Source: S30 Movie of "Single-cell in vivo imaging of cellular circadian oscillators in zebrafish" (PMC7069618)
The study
The authors made a transgenic zebrafish line, Tg(nr1d1:VNP), in which the promoter of the core clock gene nr1d1 drives a short-lived, nuclear fluorescent protein (Venus-NLS-PEST). They use two-photon imaging of live larvae to follow the reporter in single cells during development and under different lighting.

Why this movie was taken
It shows the pineal gland of one larva (DD fish 6) raised in constant darkness, imaged from 5 days postfertilization every 2 hours for one day, giving 12 image stacks. Larvae were mounted in agarose and viewed from the dorsal side. Green is the nr1d1:VNP signal. The 12 stacks appear to be set side by side in one strip, probably in time order from left to right; no labels are printed. The frames of the movie therefore seem to step through depth, not time. The tilted edges and black areas probably come from aligning the stacks. Scale and depth step are not given.

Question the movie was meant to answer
In a larva raised without light cycles, how does reporter brightness in individual pineal cells behave across a day, and how do cells compare with one another?

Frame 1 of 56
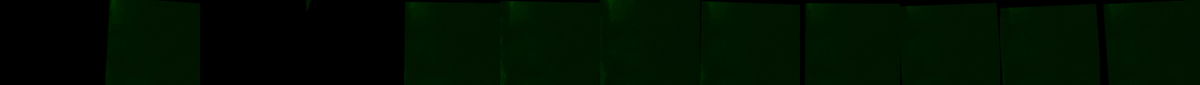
The pineal gland of this larva sits just beneath the skull roof and contains light-sensitive photoreceptor cells and projection neurons; in zebrafish generally, its photoreceptors carry their own clocks and time nightly melatonin release. In each clock, CLOCK and BMAL proteins activate genes including nr1d1, whose protein represses bmal1, while PER and CRY proteins feed back to shut CLOCK–BMAL down, giving a cycle of about a day. The nr1d1:VNP reporter gathers in the nucleus and is quickly degraded because of its PEST tag, so a nucleus should brighten and fade, with some lag, as its nr1d1 promoter turns on and off.

This larva has never had a light cycle to align its cells. A flat average across the gland could mean that the clocks are stopped or that they run out of phase, and following individual nuclei over twelve time points can separate the two.

At this first depth, no reporter-positive nucleus is resolved. Nine of the time points show only faint, diffuse signal, probably background or out-of-focus light from tissue at the edge of the gland. The first, third and fourth are essentially black, probably because alignment left no image at this depth, so their darkness says nothing about clock phase.

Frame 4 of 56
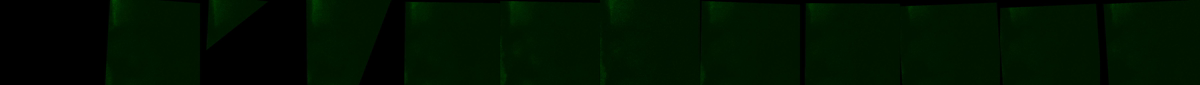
The focal plane is only approaching the first reporter-positive cells: blurred spots begin to rise above the haze in the sixth and seventh time points and, more weakly, the twelfth, but they are too far from focus to say whether the cells' clocks are running or how their phases compare.

A diffuse glow keeps to the same corner of the tissue at nearly every time point with an image, and a weak patch lies along the same side, farther down, in several. A fixed place across the day suggests one anatomical source, perhaps autofluorescent skin or blurred light from labelled cells nearby. Venus-NLS-PEST within a focused cell should instead outline a compact nucleus. Small brightness differences in this haze are therefore not evidence of rhythm.

The fourth time point, black at first, now shows the same faint tissue and corner glow as its neighbours, and the third is entering as a wedge. This supports the earlier reading that their darkness came from tilted alignment, not from silent nr1d1 promoters. The first time point still has no image.

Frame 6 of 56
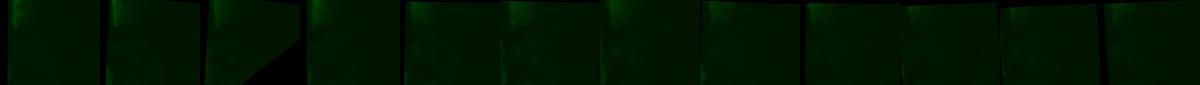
The first reporter-positive cells are coming into range, though still out of focus: a few blurred spots, apart from the corner glow, show faintly in the fifth to seventh time points and in the twelfth, and hardly at all in several others. Their patchy arrival fits stacks that entered the tissue at different depths, so it is not cells switching on at those hours. The first time point now fills with the same dim tissue as the others, and most of the third is present. This confirms that their blackness came from alignment and not from a pause in nr1d1 transcription.

With all twelve time points now represented, the diffuse corner glow recurs throughout the day. In the first it is slightly firmer, forming a short, irregular streak along the tissue edge, and it looks weaker in the last time points. That difference could tempt one to see a rhythm. However, the source is not resolved into nuclei, and each stack may be cutting it at a slightly different level. A real change in nr1d1 promoter activity remains possible, but testing it requires the same focused nucleus at successive time points.

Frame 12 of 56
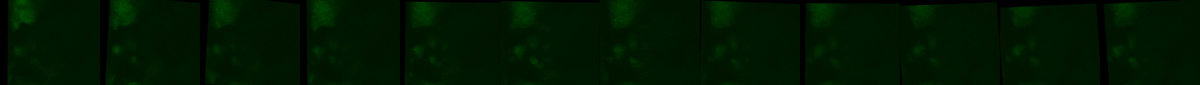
Reporter-positive cells now come into view: several compact spots, about the size expected of single nuclei relative to the larger corner patch, sit in a loose cluster apart from it. Their form fits Venus-NLS-PEST held in nuclei, probably those of the most superficial pineal cells, though skin or other overlying cells are possible. They sharpened gradually with depth, first in the sixth and seventh time points and then across the strip, so this is focus reaching them and not promoters switching on.

The same arrangement recurs through the day, which should allow the same cells to be followed. The cells do not share one ranking even here: the nucleus nearest the tissue edge is strongest in the second time point, whereas two of its neighbours are clearest from about the fifth to the seventh. Real differences in promoter output between cells could produce that, but the nuclei lie at different depths and are not all at their sharpest plane, so it is not yet evidence of differing clocks.

The corner source broadens and gains lobes with depth and is strongest in the first time point. Its breadth makes a very thin skin layer less likely, but nothing here shows whether it carries the reporter.

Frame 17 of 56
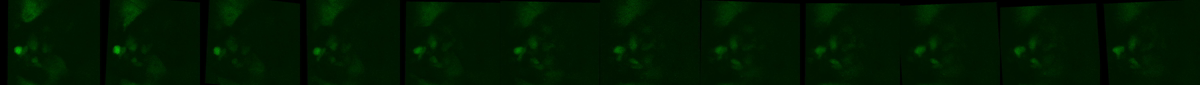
Individual cells in the cluster now show clearly different nr1d1:VNP levels. In the first time point, one nucleus sharpens steadily with depth into a compact, filled disc, while its neighbours only a cell or so away stay much dimmer. The same bright cell can be recognised across the strip. Neighbours may differ in nr1d1 promoter output, through clock phase, amplitude or cell type, but some may simply lie deeper and not yet be in focus.

The bright cell is strongest in the first two time points and has lost about a third of its signal by the third. A small neighbour near the same depth behaves differently: it dips at the third and fourth time points, then becomes a clear, slender nucleus that is brighter from about the sixth onward than it was at the start. Focus alone explains this poorly, because both cells are near their sharpest planes, so nearby cells can probably change their reporter level in different directions over the same hours.

The corner source resolves, in the early time points, into a mottled body with a brighter rim, far wider than these nuclei. This is unlike one small nucleus filled with Venus, so its identity as labelled tissue remains uncertain.

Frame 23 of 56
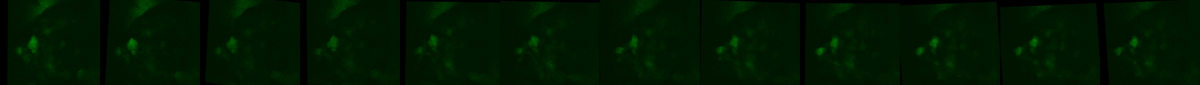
Two neighbouring reporter-positive cells lie at different depths. The bright compact nucleus of the first time point fades as focus passes below it, while the dim cell beside it sharpens and becomes the brightest object, so at least part of the earlier contrast reflected depth, not nr1d1 promoter output. The deeper cell now looks larger and lobed, probably two or more nuclei pressed together, which would need separating before either trace is measured.

Later time points, especially the ninth to eleventh, reach the superficial nucleus two or three planes deeper, confirming offset stacks. That offset makes the superficial cell seem to recover late in the strip at this plane. Judged at its own sharpest plane each time, it does not: it loses about 40% by the fifth time point and stays near that level to the end. The deeper lobed cell does recover, falling by roughly 40% at the third and fourth time points and regaining most of that loss by the last three. These neighbours therefore share a fall but not a recovery. Different clock phase or amplitude could separate them, and so could a falling baseline in one cell; one day cannot establish a rhythm in either.

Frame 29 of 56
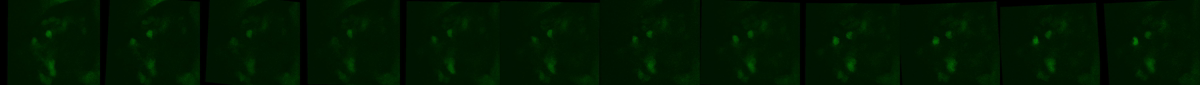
The lobed source resolves into separate reporter-positive nuclei, supporting the earlier guess. In the first time point, an upper nucleus peaks a few planes down while the larger lobe beside it and a small body beneath fade earlier. Each cell can therefore carry its own nr1d1:VNP level, and one trace across the group would mix several clocks.

Deeper still, a compact, round nucleus comes into focus nearby and overtakes the fading upper nucleus, and an elongated source farther away strengthens, probably several cells. In the last four time points the upper nucleus is still bright at this plane, partly because those stacks reach it about two planes deeper. Even at its sharpest plane, though, it falls by nearly half at the third and fourth time points and is back close to its starting level in the last three.

The round nucleus is in focus at almost the same plane in every stack, so its course is easier to trust. It loses about 30% at the third time point, rises only slightly toward the seventh, and then declines to its lowest level at the twelfth, just as its upper neighbour returns. The early fall is common to these cells, but what follows differs from cell to cell.

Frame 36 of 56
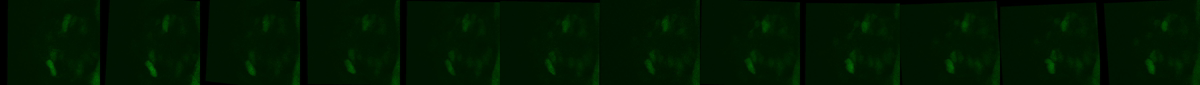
Deeper in the gland, a different set of reporter-positive cells takes over. The round nucleus fades within a few planes, while a spindle-shaped nucleus sharpens and then dims. The elongated source becomes a smooth, bent rod with a rounded end, so it may be only one or two long nuclei end to end rather than the several cells I suggested. A fainter body emerges beside it last.

These cells curve around a dark, mostly unlabelled centre. In zebrafish, pineal photoreceptors surround a lumen, so this could be that arrangement, but no marker here identifies cell type or lumen.

The spindle nucleus and rod come into focus at nearly the same planes across the strip, making comparison fairer. Both are brightest in the first two time points, lose about 30% in the single step to the third, and climb slowly after that, the spindle until about the ninth, where it stays, and the rod to a slightly lower level that slips at the twelfth. These two cells do run roughly together, unlike the round nucleus, which kept declining. Non-nuclear tissue at the gland's side also dims in that same early step, by about a tenth, so part of the sudden fall is probably a change in imaging and only the remainder a loss of reporter.

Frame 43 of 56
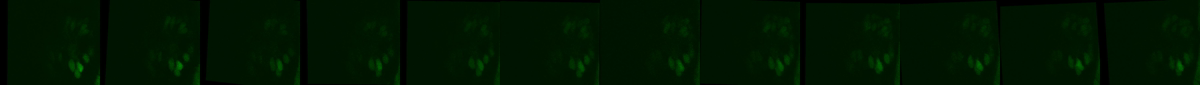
A deeper set of pineal cells, across the dark centre from the rod, now gives the strongest nr1d1:VNP signal. The rod and the body beside it fade with depth while a tight group of oval nuclei sharpens, and the spindle resolves into two slender parallel nuclei before dimming. Reporter-positive cells thus lie on several sides of the centre, at different depths, which fits cells around a lumen but does not prove it.

Within the new group, the brightest nucleus touches a clearly outlined oval one with about half its signal. Both are sharpest at almost the same plane, so depth does not explain the contrast: neighbours differ in reporter level, perhaps through clock amplitude or cell type.

The two touching cells also part over time. The brightest falls by more than a third to the fifth time point and regains some, to about three quarters of its start, over the last three, whereas its oval neighbour stays near 60%. Across the gland, a dim nucleus at similar depth does the reverse of the brightest: it climbs from the third time point to the eighth or ninth, then drops by about a third by the twelfth while the brightest is rising. Partial recovery in some cells argues against simple progressive bleaching of all of them, but these courses are not one common rhythm.

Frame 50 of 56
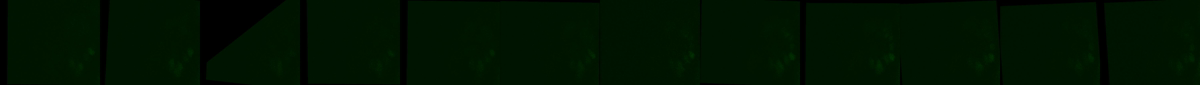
The focal plane is leaving the deepest brightly labelled pineal cells. The tight oval group holds its signal for a plane or two and then dims at all twelve time points, while the patch across the dark centre fades sooner, though it lingers in the seventh to tenth. Because stacks taken hours apart lose signal over nearly the same planes, this reflects the lower limit of the labelled cells, or of useful imaging depth, and not nr1d1 promoters shutting off.

A short chain of smaller nuclei, running outward from the oval group, is the last to remain. These cells probably sit slightly deeper, continuing the curve around the centre.

In the first two time points the brightest nucleus starts strongest but fades early, whereas the eighth to tenth keep it longest, which fits stacks reaching it at slightly different depths. In the planes just before the fade, the chain does not follow the brightest nucleus: it is low only around the third and fourth time points and highest around the seventh to ninth. Light loss at this depth makes these cells weaker evidence than the shallower ones, but they too fail to show one trough shared through the middle of the day. The faint remnants now visible cannot be ranked by phase.

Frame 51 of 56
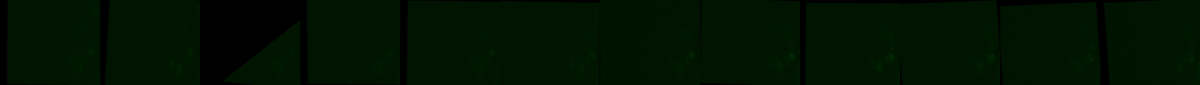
The pineal cells simply dim a little further over this single step in depth. The last reporter-positive nuclei persist as faint remnants in the same place at most time points, clearest from about the seventh to the tenth. The same chain was also fairly strong around those time points where it was better focused, so depth offset and reporter level cannot be separated in these remnants.

The main difference is at the third time point, where the tissue is cut back to a smaller wedge as the plane passes out of its tilted stack. No cells went silent there; that part of the gland simply has no data at this depth.

This matters for the clock reading because the third time point falls at the start of the shared fall. Its missing wedge does not explain that fall, since the brighter nuclei lie at depths the stack covers fully and were already dimmer there at their sharpest planes. The better reason for caution is that non-nuclear tissue beside the gland dims in the same step, which points to some loss in imaging on top of any drop in reporter.

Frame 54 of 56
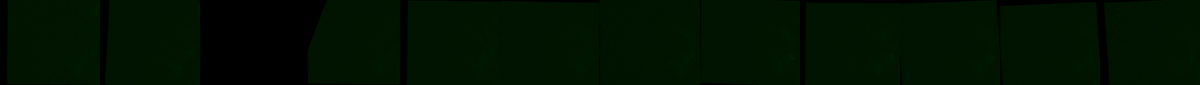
The plane leaves the last reporter-positive pineal cells. Their compact remnants stay recognisable longest around the eighth to tenth time points, then blur into haze within about two planes. This near-simultaneous loss in stacks hours apart marks the lower limit of detectable cells, not promoter shut-off. It also cannot show that deeper tissue lacks nr1d1 activity, since scattering weakens signal with depth.

The third time point has now run out of tissue, and the fourth is losing a corner. Both stacks are tilted, but the brighter nuclei sit well inside them, so their dimness at these hours is not a product of the missing edges.

The full depth series leaves two separate findings. Nearly all the cells fall together between the second and third time points, in company with some of the surrounding tissue. Afterwards they part: some nuclei climb back to their starting level, others recover partly or peak near the middle and decline again, and a few never recover. With one day sampled, a changing developmental level of reporter expression could contribute, and neither aligned nor independent clocks in darkness are proven.

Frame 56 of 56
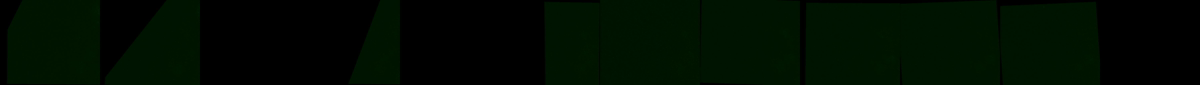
The pineal cells give no further information about their clocks here: the last blurred haze, lingering longest around the eighth and ninth time points, sinks into background within two planes, and no nucleus is distinct at any time point. The fifth and twelfth time points go black and the first, second, fourth and sixth lose tissue because their stacks end, so no cells fell silent. The fifth vanishes whole in a single step, suggesting little tilt, whereas the twelfth was first cut obliquely. These endings lie below the brighter nuclei and do not affect how those compare.

Across the whole series, neighbouring cells differ in nr1d1:VNP level and also in how that level changes. An early fall is common to nearly all of them, but later maxima are spread from about the seventh to the twelfth time point, with the largest number near the ninth. That fits cells whose nr1d1 promoters are active but only loosely coordinated without light cycles. Proof that each one is a running clock needs more than one day.

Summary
In a cellular clock, CLOCK–BMAL switches on nr1d1 and its repressors then shut that drive off. The short-lived nuclear Venus follows this promoter with some lag. This movie steps through depth at twelve time points, two hours apart.

The first reporter-positive nuclei appeared as blurred spots in frames 4–6 at a few time points and were recognisable throughout by frame 12. Successive sets came into focus through about frame 43, curving around an unlabelled centre, and the deepest group faded by frames 50–54. These changes reflect focus, not promoter switching.

Taking each of 19 nuclei at its own sharpest plane, all dimmed by about 17–39% between 2 and 4 h. After that they diverged. By 18–22 h they ranged from 60% to 120% of their level in the first two time points. Non-nuclear tissue at the gland's edge also dimmed by 12–14% in the early step, so part of the shared fall is probably imaging. Cells stayed labelled all day, and because the reporter is destabilised this suggests continuing nr1d1 transcription rather than leftover protein.

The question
The movie answers this partly. Individual cells keep nr1d1:VNP signal through the day without light cycles, but they differ in level and in time course. One upper nucleus (frames 24–29) falls by nearly half and returns close to its start. Its round neighbour peaks weakly near 12 h and ends at its lowest, the bright superficial cell never recovers, and a slender cell beside that one ends brighter than it was for most of the early hours. Later maxima are spread over about 12–22 h, most often near 16 h.

A larva raised in light–dark cycles and imaged the same way (S17) looks different. Of 17 gland nuclei followed there, 14 peak at the seventh or eighth time point, and every pair rises and falls together from the fourth onward. In the present fish the typical correlation between two cells over that stretch is about 0.3–0.45, against 0.8 in that larva, and between a fifth and a third of pairs run opposite. Two other dark-raised larvae (S29, S31) also show looser agreement. Light cycles are therefore probably needed to bring these cells tightly into step. In other work, zebrafish larvae showed per3 reporter rhythms only after light–dark cycles [PMC546037], and cultured cells are described as drifting apart in darkness while each keeps cycling [PMC8280200].

The early fall followed by maxima only about 16 h after the start does not look like one 24-h cycle. The two other dark-raised larvae also begin by dimming, which could be an effect of starting to image. One day and one fish per movie cannot tell weak, damped clocks from strong clocks out of phase.

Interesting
First, close neighbours differ in both level and course. The brightest nucleus and the oval one touching it (frame 43) differ about twofold at almost the same sharpest plane, and only the brighter one partly recovers. They could differ in cell type, maturity, clock amplitude or phase. I am fairly sure of the difference, not its cause. Photoreceptor-subtype markers with traces over several days would test it.

Second, labelled cells curve around a dark centre (frames 36–43). This could be photoreceptors around the pineal lumen, or unlabelled cells could fill the centre. I am fairly sure of the arrangement and unsure of its identity. A membrane or lumen marker, with a pan-nuclear label, would distinguish these.

Third, nuclear shapes vary from round to slender, and a smooth bent rod appears (frame 36). Different shapes could mark different cell types, while the rod may be joined nuclei or signal outside nuclei. My confidence is low. Higher-resolution imaging with a nuclear counterstain and cell-type markers would show which, and whether shape predicts reporter level.

